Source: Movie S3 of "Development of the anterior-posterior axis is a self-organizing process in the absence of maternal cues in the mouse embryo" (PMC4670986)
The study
The authors culture early mouse embryos outside the mother under different physical conditions, and trace labelled cells, to test whether setting up the anterior-posterior axis depends on interaction with, or mechanical force from, maternal tissue.

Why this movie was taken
It belongs to the experiments on peri-implantation embryos, recovered at embryonic day 5.0 and cultured without external mechanical pressure. The paper's culture medium is serum-free (IVC2). Embryos carry Cer1-GFP (green), used as a reporter of the distal visceral endoderm (DVE), a signalling centre that expresses Nodal antagonists and is involved in axis specification. The grey image shows the embryos' outlines and is probably bright field, though this is not stated. Single panel, with more than one embryo in the field; the caption does not say which one to follow. The printed clock runs from 0 to 28 h 54 min 58 s over 52 frames, about 34 min apart if evenly spaced. Scale bar 20 µm.

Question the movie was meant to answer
In embryos cultured from E5.0 without external pressure, is there Cer1-GFP signal, where is it, and how do its position and the shape of the labelled cells change over time, if at all?

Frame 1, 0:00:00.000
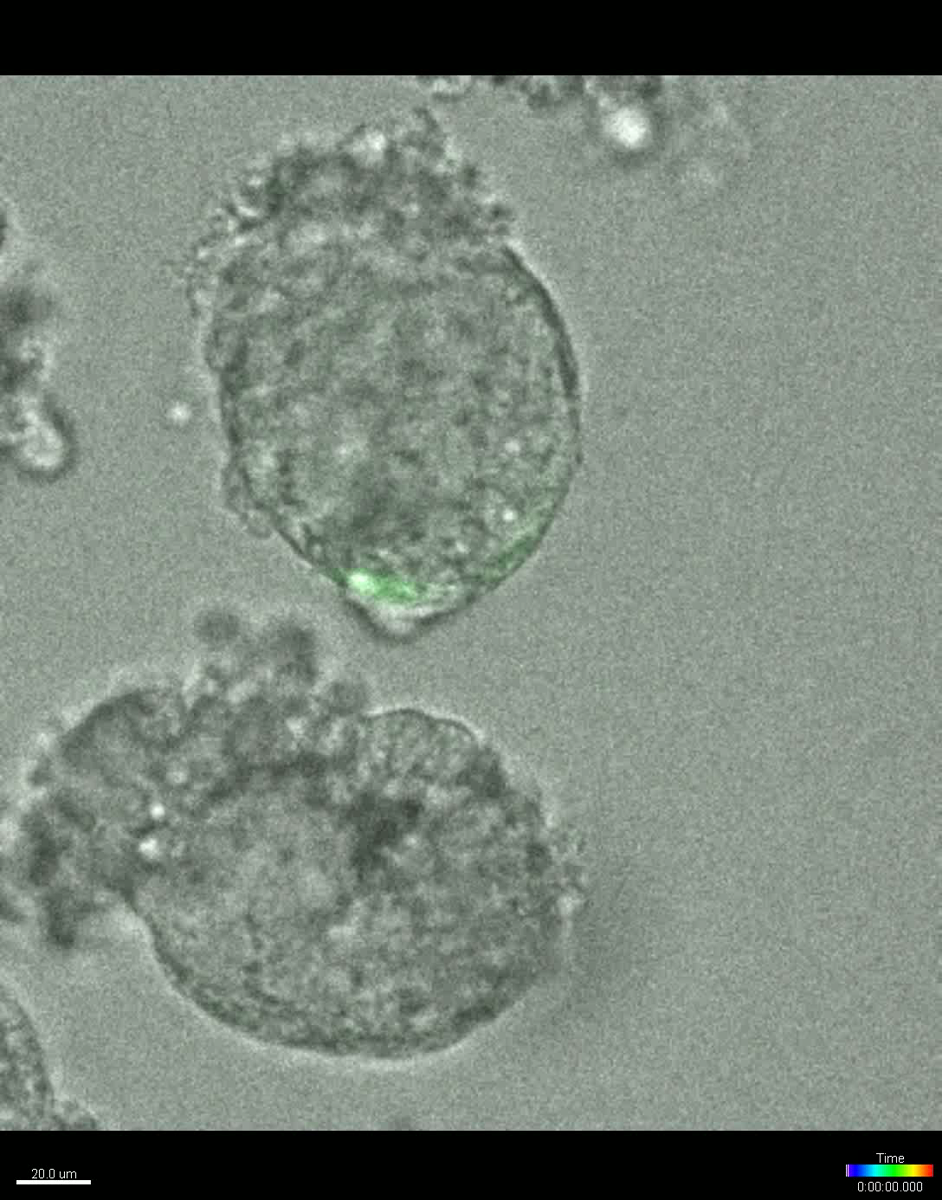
Each embryo at this stage is a short egg cylinder: the pluripotent epiblast sits distally, the extraembryonic ectoderm proximally, and a single-layered epithelium, the visceral endoderm (VE), wraps both. In normal development, VE cells at the distal tip become the DVE around E5.5 and secrete the Nodal and Wnt antagonists Cer1, Lefty1 and Dkk1. DVE cells then move to one side, and the anterior VE that forms there restrains posterior fate in the adjacent epiblast. One proposal holds that squeezing by the uterus is needed to induce the DVE. Culture from E5.0 without external pressure tests whether the embryo can produce and position these cells by itself.

The upper embryo has already switched on Cer1-GFP in a few cells, brightest in a flattened patch at the smooth end, with a weaker streak along one flank. The ragged opposite end is probably the proximal, trophoblast-bearing side, which would make the patch distal. Because the reporter is on at the start, induction in this embryo could have begun in the uterus; Cer1 is also expressed in some earlier primitive endoderm cells, so signal alone does not prove DVE identity. The lower embryo, rounder and with attached cell clumps, shows almost no reporter, making it the more informative test of new induction.

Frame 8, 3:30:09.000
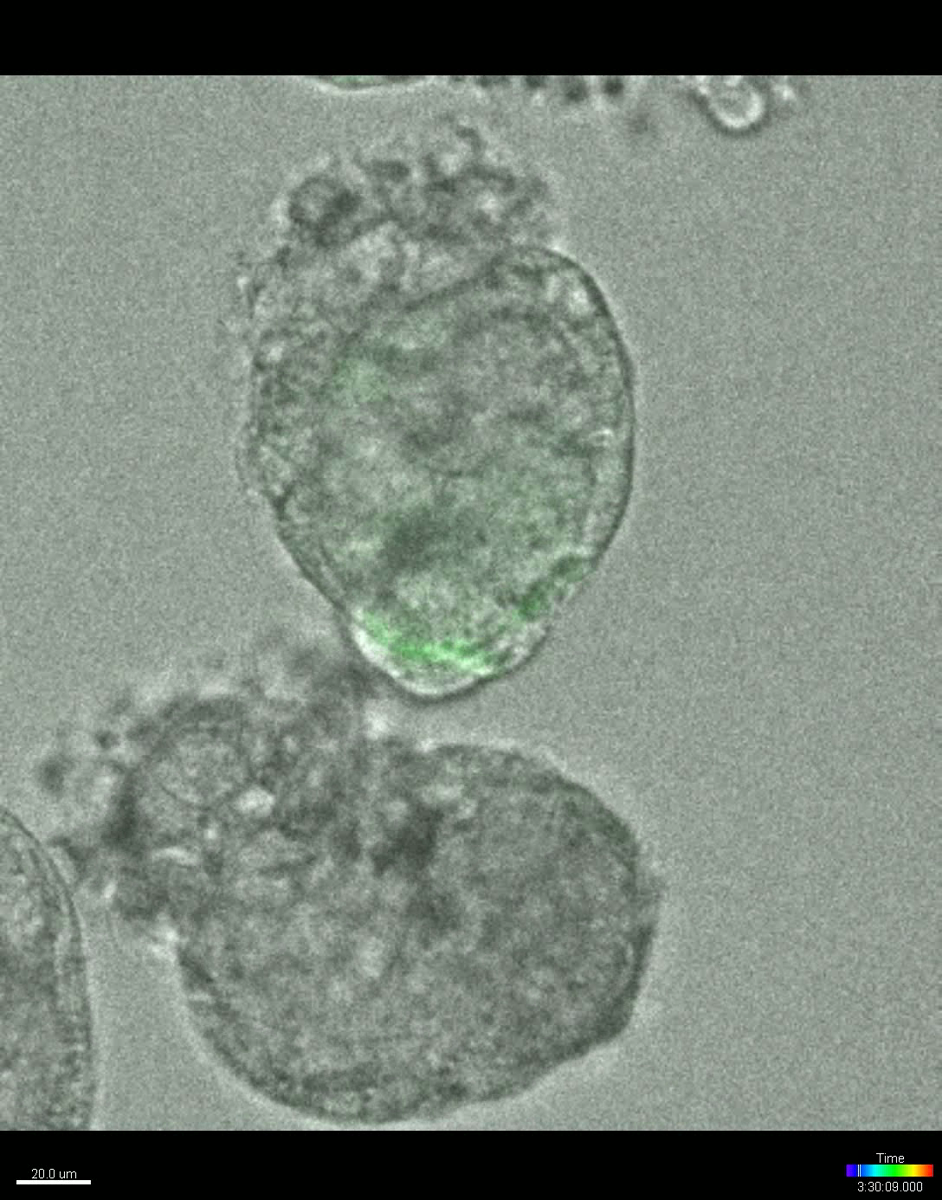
The upper embryo keeps Cer1-GFP on and centred on its distal tip, without external pressure, while labelled tissue pushes out there. The bump widens from about 35 µm at 1.5 h to 55 µm now, and a cap that was clear at first fills with granular, labelled material. The compact patch has spread into a band that joins the streak on one flank. Probably existing tissue, VE with epiblast beneath it, is starting to bulge past a covering layer; VE cells growing taller, as DVE cells do in normal embryos, could add to the cap but would not make one this wide.

Fainter signal has also appeared over the body, probably from VE cells on the near or far surface, though some may be out-of-focus light or autofluorescence. The labelled population has not shifted to one side, so there is no sign of anterior migration yet. The embryo is modestly longer, consistent with continued growth.

The lower embryo has also enlarged but shows only a trace of signal along one edge, too weak to call induction. Growth alone has therefore not brought clear Cer1 expression here so far.

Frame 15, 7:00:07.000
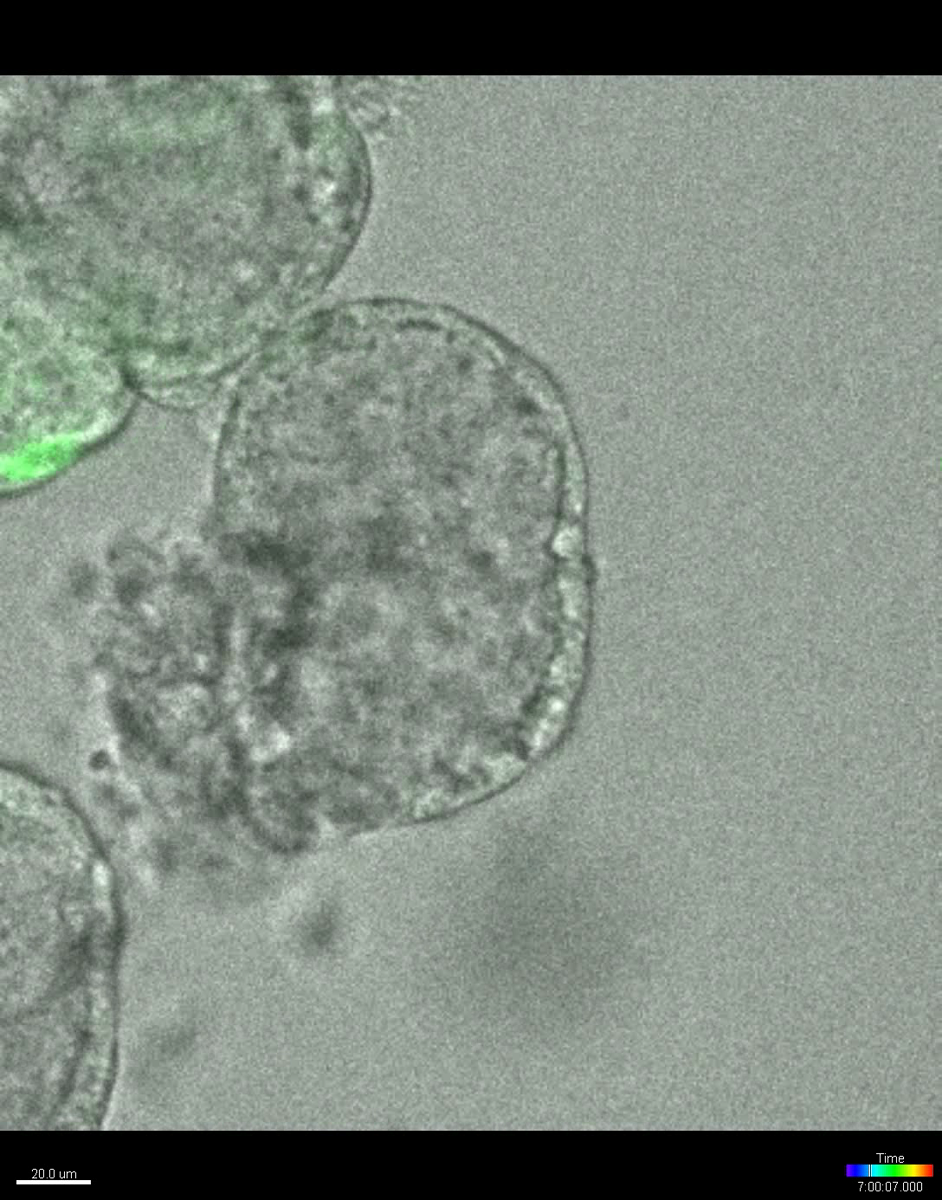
The upper embryo is pushing its distal end out as a distinct lobe, with the brightest Cer1-GFP cells still at or near the tip. The cap first became set off by a neck, then swelled within about two hours into a broad lobe, roughly 70 µm across and angled to one side. That is too fast for cell division alone, so existing tissue is probably being displaced, perhaps epiblast and its VE squeezing through a gap in a surrounding membrane. While the lobe is wholly in view, to about 6 h, its reporter roughly doubles in area and peak brightness; GFP may be accumulating, or labelled cells once beneath the covering may now face the imaged plane.

The labelled cells have moved with the lobe, so its tilt is not evidence of anterior migration. By 7 h the embryo has drifted partly out of view. The edge of another embryo, glimpsed at 4 h, also carries Cer1-GFP, so early expression is not peculiar to this one.

The lower embryo has turned, revealing a clear outer layer, probably VE, opposite its attached cells. Between 5 and 6 h one short stretch of its distal VE reaches two to three times the rim's faint background. This may be a first trace of Cer1-GFP, though stray light from the touching embryo could contribute, so induction remains unproven.

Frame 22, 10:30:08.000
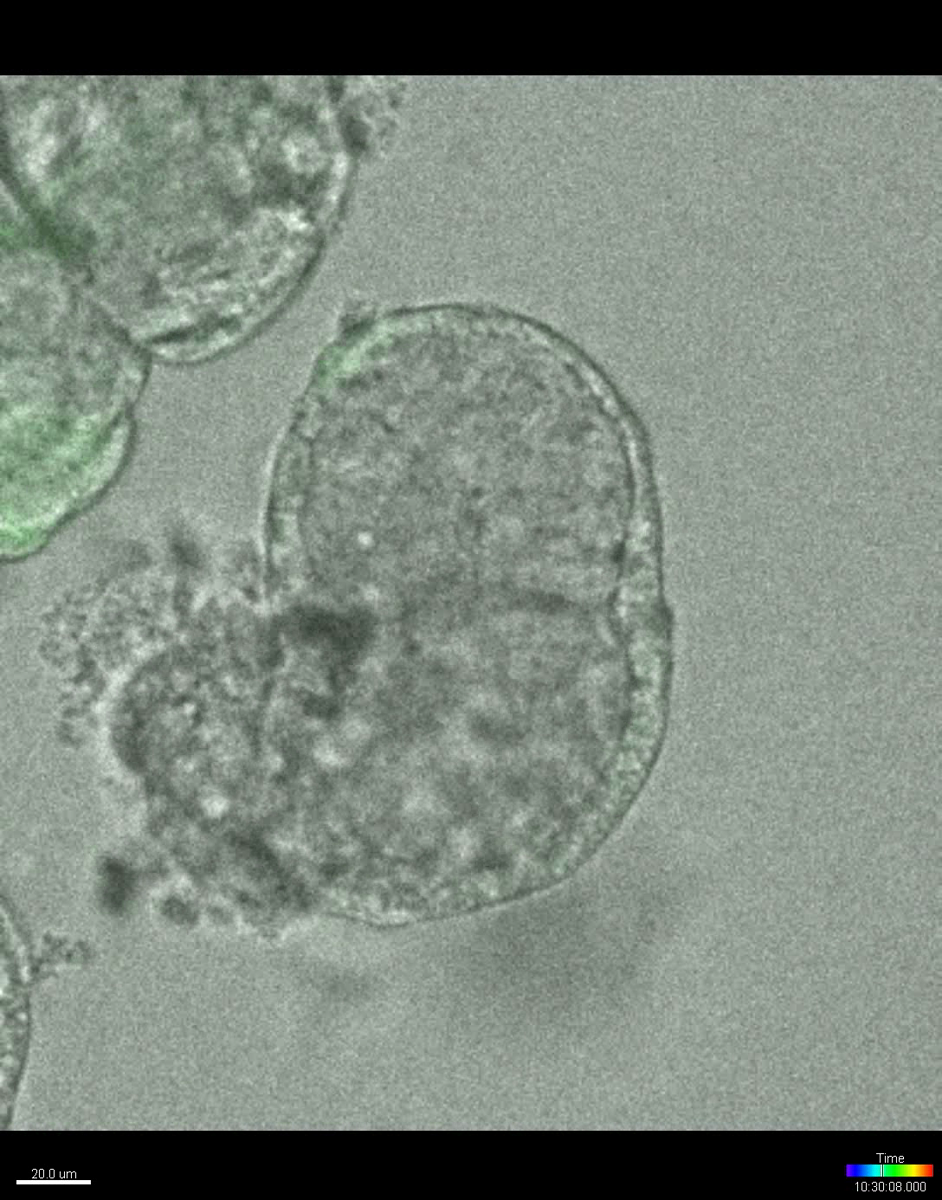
The lower embryo is taking on a clear egg-cylinder organisation and probably beginning to express Cer1-GFP at its distal end. It lengthens from roughly 145 to 170 µm while widening much less. An internal boundary sharpens across its middle, probably separating finer-textured epiblast from coarser extraembryonic ectoderm beside the attached cells, which are probably ectoplacental cone; turning into a better view may add to the sharpness. The VE is thin over the distal half and thicker proximally, as in normal embryos. Growth and regional organisation thus continue without external pressure.

From 10 h, a faint Cer1-GFP patch emerges in the VE on one shoulder of the distal tip, two to three times brighter than the rest of the rim. From 8 to 9.5 h that shoulder was no brighter than the rim, but a similar trace lay on the distal VE at 5 to 6 h, before the embryo finished turning. The patch may therefore be the same cells returning to focus, and onset could be earlier than now. Its off-centre position does not show migration, because no cells were seen travelling there.

The upper embryo's lobe still carries Cer1-GFP where it remains in view, but its tip lies at or beyond the edge of the field.

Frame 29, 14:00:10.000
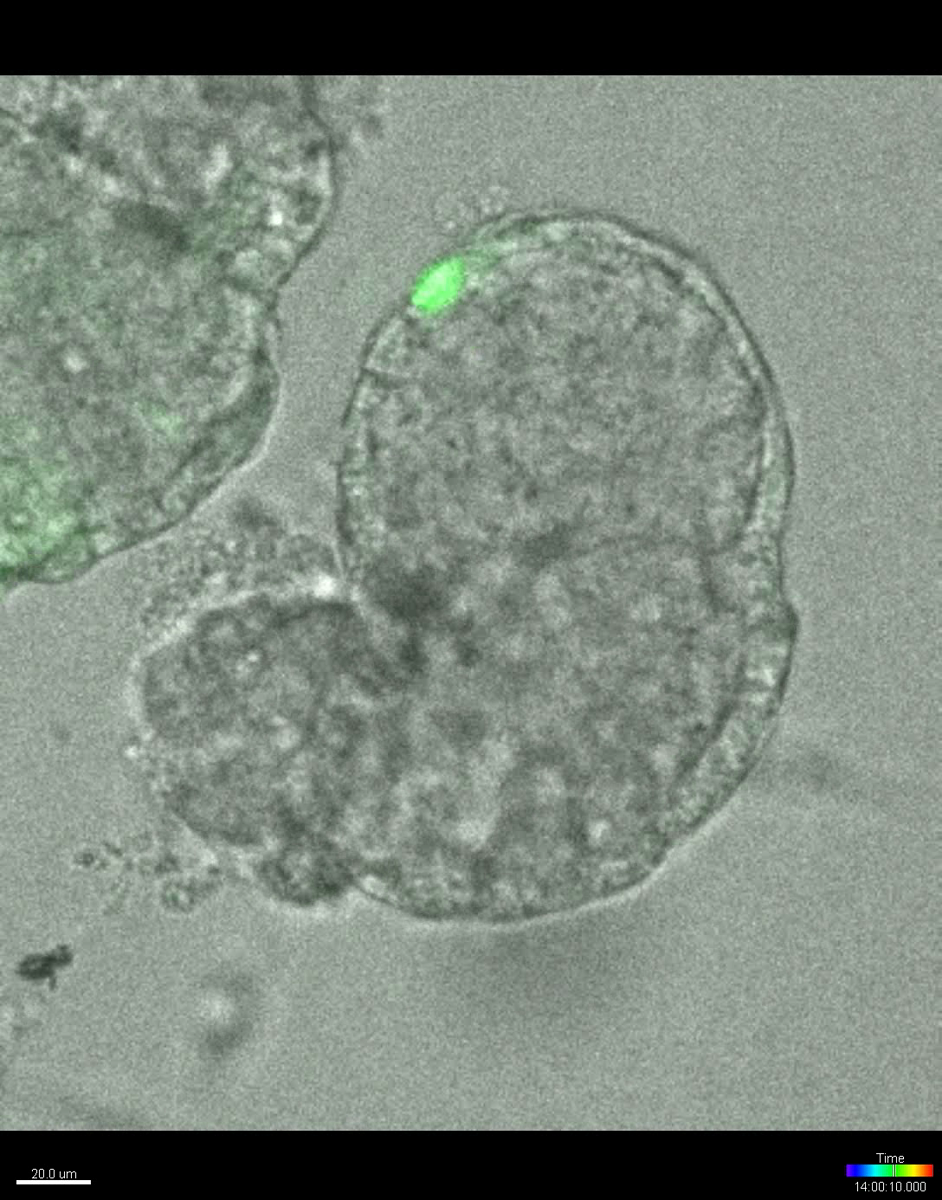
The lower embryo now clearly expresses Cer1-GFP in distal VE without external pressure, strengthening the earlier tentative call of induction. The faint stretch on the distal shoulder brightens about fivefold by 12 h, then climbs more slowly. By 13 h the strongest signal is confined to its proximal edge, and at 14 h it fills one compact oval cell, or perhaps two packed together, with dimmer VE trailing toward the tip. Such a progressive rise within the epithelium makes rotation alone an unlikely explanation, and it is much too bright for autofluorescence. GFP takes time to accumulate, so promoter activation probably came earlier.

The bright cell keeps roughly the same place relative to the tip and the epiblast boundary, so there is still no clear migration. Its rounder shape could reflect thickening, crowding or preparation for division. The cylinder meanwhile grows to about 190 µm, and the attached proximal tissue rounds into a smoother lobe.

The upper embryo's lobe re-enters view from 12.5 h, now well over 70 µm across and wrapped in a VE-like layer, with Cer1-GFP strongest at its far end. It looks as if the embryo proper is slipping out of its old covering with its labelled end leading.

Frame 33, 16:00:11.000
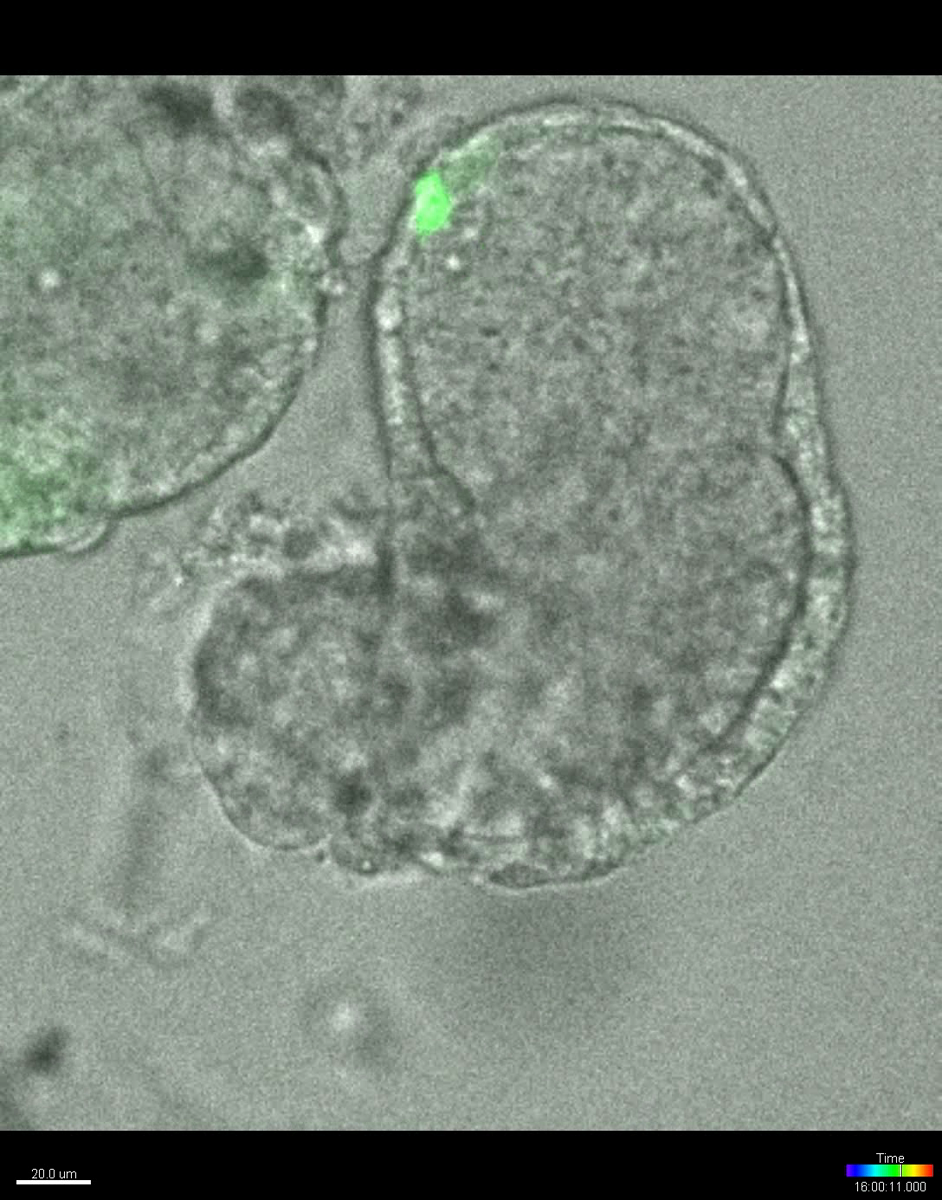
The lower embryo keeps elongating as an egg cylinder while its Cer1-GFP cell stays on the distal shoulder, so induction persists without external pressure but still without clear migration. Its length rises from about 190 to 210 µm with little change in epiblast width, so growth is largely axial. The bright cell lies 15 to 18 µm below the tip until 15.5 h and 26 µm below it at 16 h, but that step comes as the embryo tilts.

On the labelled flank, the VE between the bright cell and the attached proximal tissue lengthens and stands out as a sheet, partly perhaps because the embryo has turned. The pucker in the opposite VE, just proximal to the epiblast boundary, sharpens around 15 h and then smooths out, probably as the elongating core takes up slack in the VE.

The bright cell alternates between rounder and more elongated outlines, suggesting an active or deformed cell, but no division is seen. Only its neighbour toward the tip carries dimmer reporter, so expression has not visibly spread.

The upper embryo's lobe and body merge into one smooth outline as the neck disappears, and Cer1-GFP stays strongest at the end that emerged first. Its labelled pole has thus come through the bulging intact.

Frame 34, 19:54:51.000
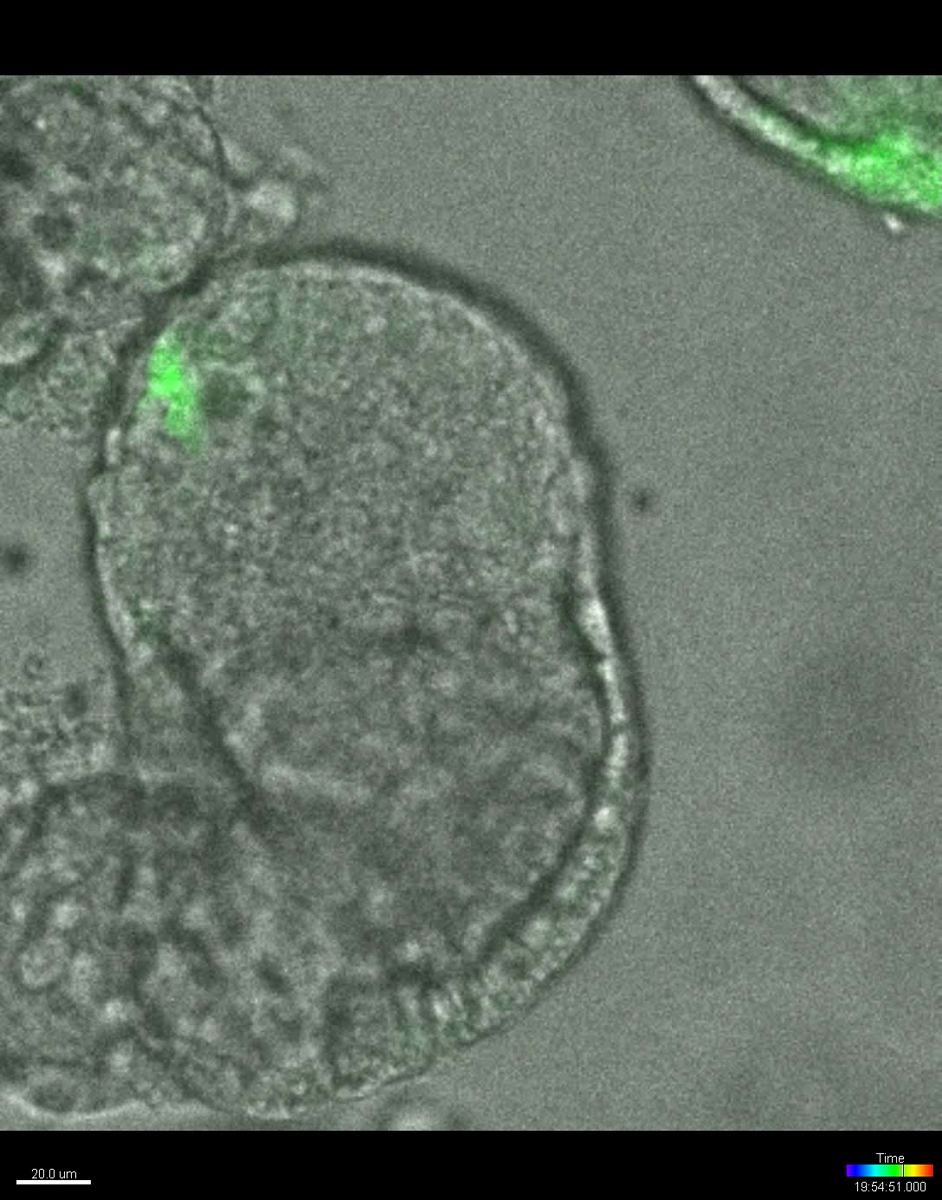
After almost four hours without images, the lower embryo's Cer1-GFP cells have changed shape and may lie slightly more proximally. The compact oval of about 18 µm is now an irregular streak of about 30 µm whose narrow end points away from the tip. Its centre is roughly 38 µm below the tip along the cylinder's axis, up from about 26 µm, while the epiblast grows only slightly. This could be a stretching or protruding DVE cell, or two neighbours in line; in normal embryos, migrating AVE cells extend long projections proximally (PMC2914637). But the signal now lies inside the outline, as if VE were viewed obliquely. The field was recentred and its brightness and focus changed across the gap, so the cells cannot be followed through it, brightness cannot be compared, and migration remains unproven.

The cylinder reaches about 235 µm, with a sharper boundary between epiblast and extraembryonic ectoderm. The proximal VE is thick, cuboidal to columnar, so regional VE shape persists without external pressure.

Another embryo's edge now in view carries a strong Cer1-GFP stretch in its VE. Its history is unclear, so it cannot show when induction occurred.

